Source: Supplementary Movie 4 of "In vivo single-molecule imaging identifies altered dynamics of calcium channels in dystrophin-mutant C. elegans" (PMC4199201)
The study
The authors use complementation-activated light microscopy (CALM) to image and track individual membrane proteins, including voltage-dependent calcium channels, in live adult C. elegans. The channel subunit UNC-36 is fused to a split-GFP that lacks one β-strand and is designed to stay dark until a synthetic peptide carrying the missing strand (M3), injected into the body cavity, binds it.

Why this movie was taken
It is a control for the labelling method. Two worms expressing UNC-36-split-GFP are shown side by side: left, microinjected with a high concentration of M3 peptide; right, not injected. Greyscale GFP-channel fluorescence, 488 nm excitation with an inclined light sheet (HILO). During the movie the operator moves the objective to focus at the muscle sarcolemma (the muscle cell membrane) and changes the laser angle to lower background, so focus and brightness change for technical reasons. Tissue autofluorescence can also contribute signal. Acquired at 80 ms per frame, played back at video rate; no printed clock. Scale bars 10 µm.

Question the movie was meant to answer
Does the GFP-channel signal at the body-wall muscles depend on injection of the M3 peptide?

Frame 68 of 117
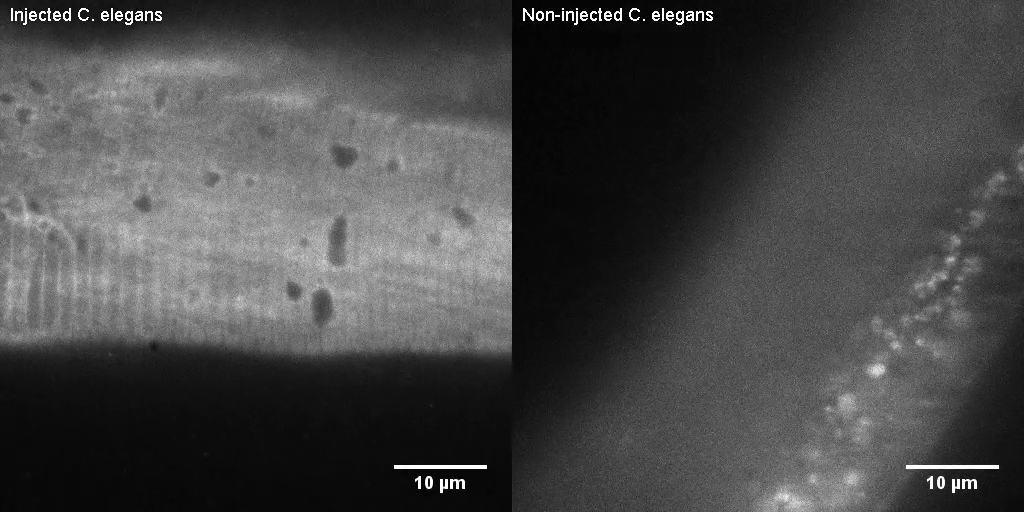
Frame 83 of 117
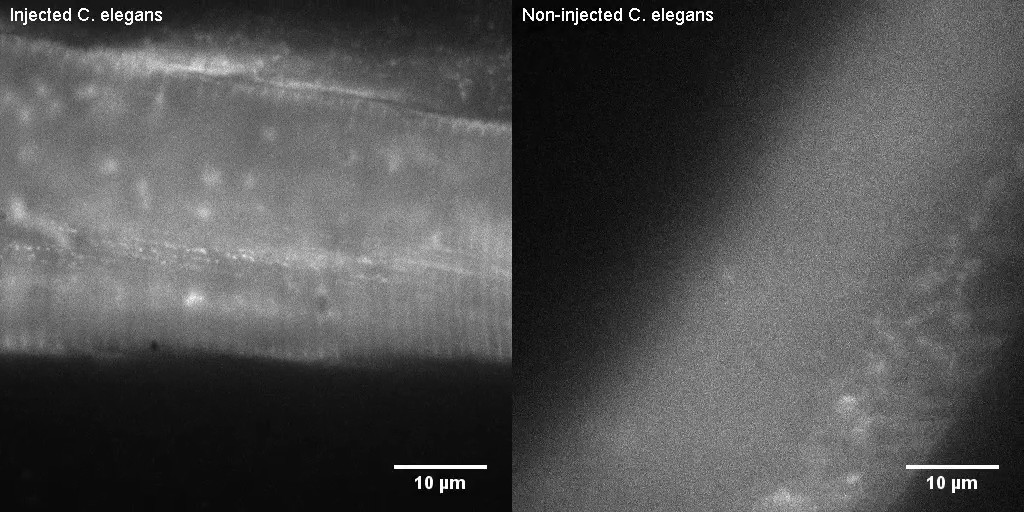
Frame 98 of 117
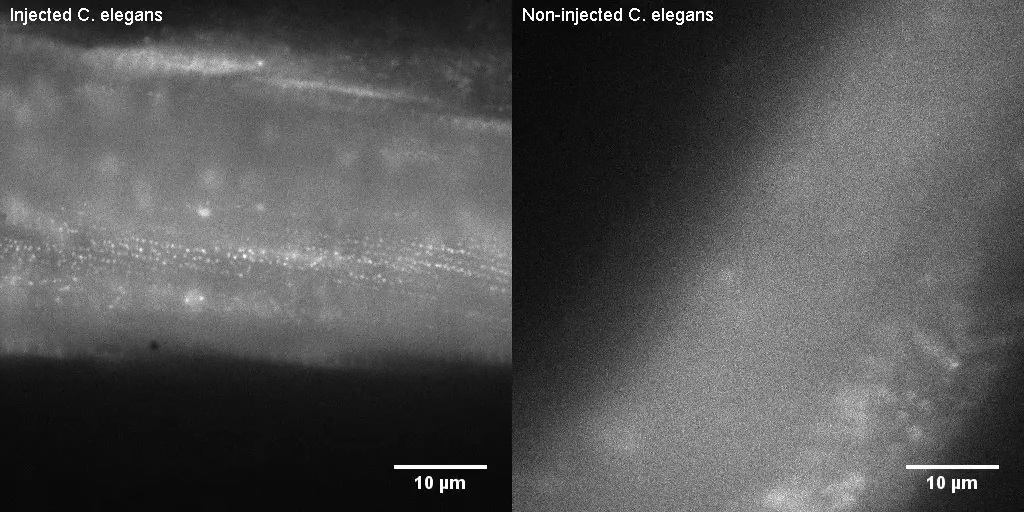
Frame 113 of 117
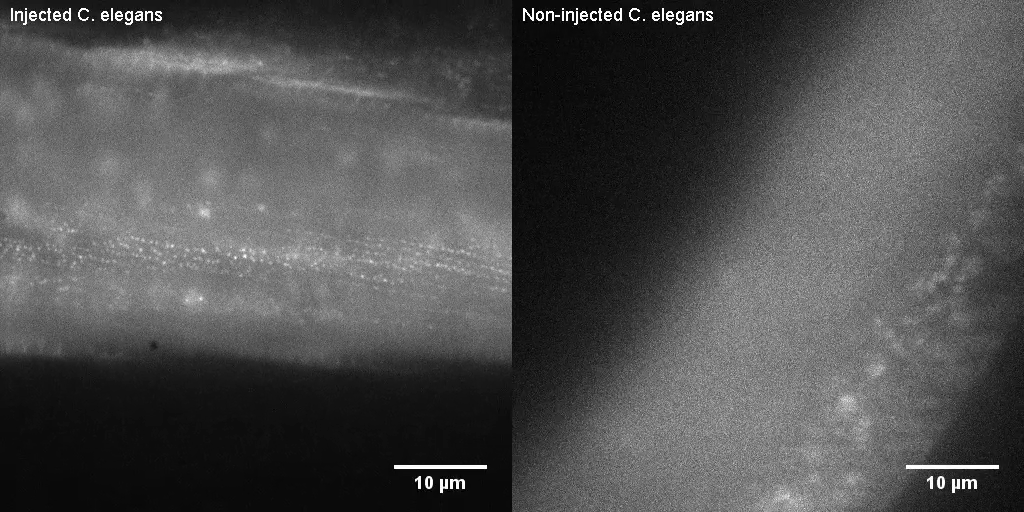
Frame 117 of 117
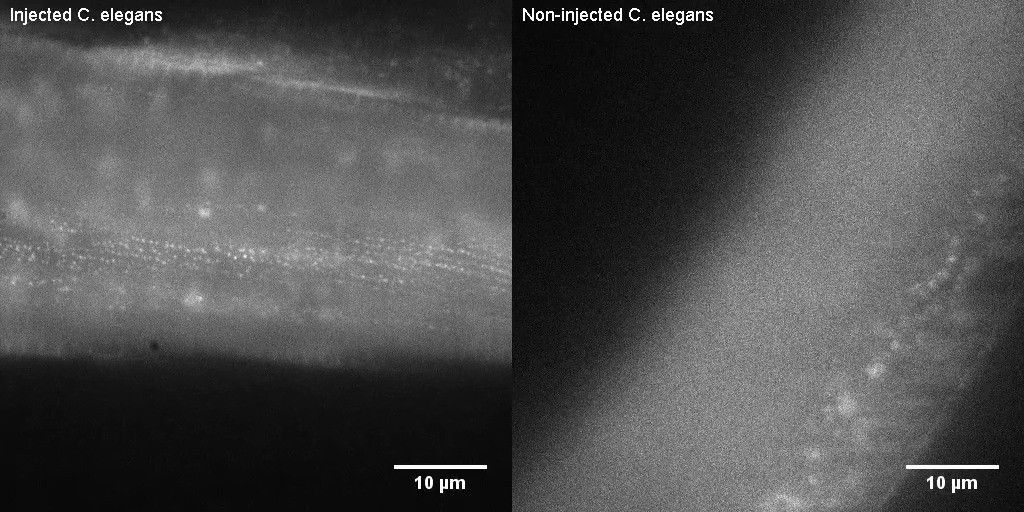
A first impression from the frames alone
Neighbouring dot rows may alternate between dense bodies and M-lines rather than all marking dense bodies. Several parallel rows run slightly oblique to the body. The notes put dots about 0.8 µm apart and the closest rows about 0.9 µm apart, tighter than the 1.0–1.5 µm dense-body gaps they cite. In C. elegans muscle, dense-body rows and M-line attachments alternate along the sarcolemma. My inference is that UNC-36 may cluster at both attachment types, which would halve the apparent row spacing. A different channel lattice, or cuticle or epidermal structure, would also fit.

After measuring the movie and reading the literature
Calcium-channel dot rows are ordinary sarcomere rows
Rows of calcium-channel dots about 0.95 µm apart are real in this one injected worm, but no patch shows proven alternation between two kinds of muscle anchor, and the authors' own staining already puts the channels mainly between the dense-body rows.

What decides this finding is which muscle structure each dot row sits on, and that was not tested: the movie has no marker for dense bodies or M-lines, and no injected worm lacking the split-GFP. In C. elegans muscle, dense bodies anchor thin filaments and M-lines, midway between their rows, anchor thick filaments. The first reader proposed that UNC-36 sits alternately on both, halving the row spacing.

The dots themselves are real in the one injected worm. They stay still over frames 83–117, and 88% of the dots found in one half of the sharp frames return in the other, against 6–18% for shifted positions. Their rows have a median gap of 0.97 µm.

Alternation is not established. Row brightness reached p < 0.05 in 0 of 5 windows here and 1 of 20 patches elsewhere, though the test found only 10 of 20 simulated alternations. Some results lean the first reader's way: gaps are near-equal, as midway M-lines would give, and 1 of 2 patches has a two-row repeat slightly above the simulated null. The premise is soft, because 0.97 µm is barely below a cited 1.0–1.5 µm gap that is between dense bodies, not stated between rows.

Rows of dots recur in 3 of 3 other UNC-36 movies and were not seen by eye in the CD4 movie. Two of these recordings hint at paired rows: a two-row repeat beat the null in 5 of 5 evaluable patches, but alternating gap lengths did so in only 2 of 5, and other patches or Movie 5 were weak or irregular. The repeat could reflect brightness instead of spacing, so I do not use it to exclude the first reader's idea.

The source paper gives the best answer. Fig. 3f shows UNC-36-split-GFP mainly between PAT-3 dense-body rows; the text names the A-band and infers two nanodomains per sarcomere from a 769 nm neighbour distance, close to my 0.80 µm. Supplementary Fig. 7b shows similar dot rows after high peptide. Against a simple match, the Fig. 3f row gap is wider, about 1.45 µm by eye, and the cause of that difference is unknown.

Verdict: rows confirmed; alternation unproven; interpretation not supported; localization already reported. Left as open is whether one or two channel rows lie in each sarcomere. Imaging M3-completed UNC-36 with UNC-89 and ATN-1 would answer it.

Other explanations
1. Alternating dense bodies and M-lines (the finding), about 10%. For: near-equal gaps in this worm; dim rows between bright rows on the right; a two-row repeat just above the null in 1 of 2 main patches; half of a 1.45 µm sarcomere would be 0.73 µm. A stronger two-row than one-row repeat in sibling movies could also come from brightness alternation. Against: dense-body rows are mostly UNC-36-poor in Fig. 3f; 0 of 5 windows significant; some sibling patches have unequal gaps.
2. All rows on dense bodies, about 5%. Against: Fig. 3f.
3. Cuticle or epidermis, about 5%. For: no injected worm lacking split-GFP is shown. Against: transverse cuticle-like striations appear at other focal planes in the same movie, and the dots form muscle-like bands in other UNC-36 movies.
4. Autofluorescence, about 5%. Against: the non-injected worm shows no such rows in the frames supplied; but that is one worm, with unmatched focus and position.

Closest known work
PMC4199201 (source, opened in passages) is the nearest: same protein, same kind of dots, placed between dense bodies, two nanodomains per sarcomere. Left over: only row-to-row spacing and whether rows differ.
PMC12703992 (opened in passages): dense-body gaps 1.0–1.5 µm, nearest about 1.0 µm; no calcium channel in the passages read.
PMC12869499 (opened in passages): sarcomere length varies with body region and locomotion; no channel in the passages read.
PMC3096668 (opened): muscle protein localizome; no match to my search words.
PMC8937234 (search result only): Shank couples EGL-19/CaV1 to BK channels in body muscle.
PMC7538588 (search result only): PIX-1 sits at both M-lines and dense bodies, so a protein at both is a known kind.

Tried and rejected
Odd-even brightness: 0 of 5 main windows, low power.
Paired rows as a general claim, narrowed after these contrary results: gap anticorrelation exceeded the even-row 95th percentile (0.70) in only 2 of 5 evaluable sibling patches, at 3 of 4 and 2 of 3 angles; the other three gave 0.51–0.69 or 0.24. One dys-1 patch had 0.15 at one row and 0.07 at two, and one Movie 3 patch only 0.11 against 0.18. Movie 5 has irregular gaps and was not compared with the null. One dys-1 patch returned no value. In the main movie one patch exceeds the gap null (0.78–0.83) and the other is strongly opposite (-0.77 to -0.91).
Limits of the null: one simulated patch size, fixed angle, 60 repeats, no angle selection.
PMC11087772 could not be opened. Movie 1 (injection) was not opened.

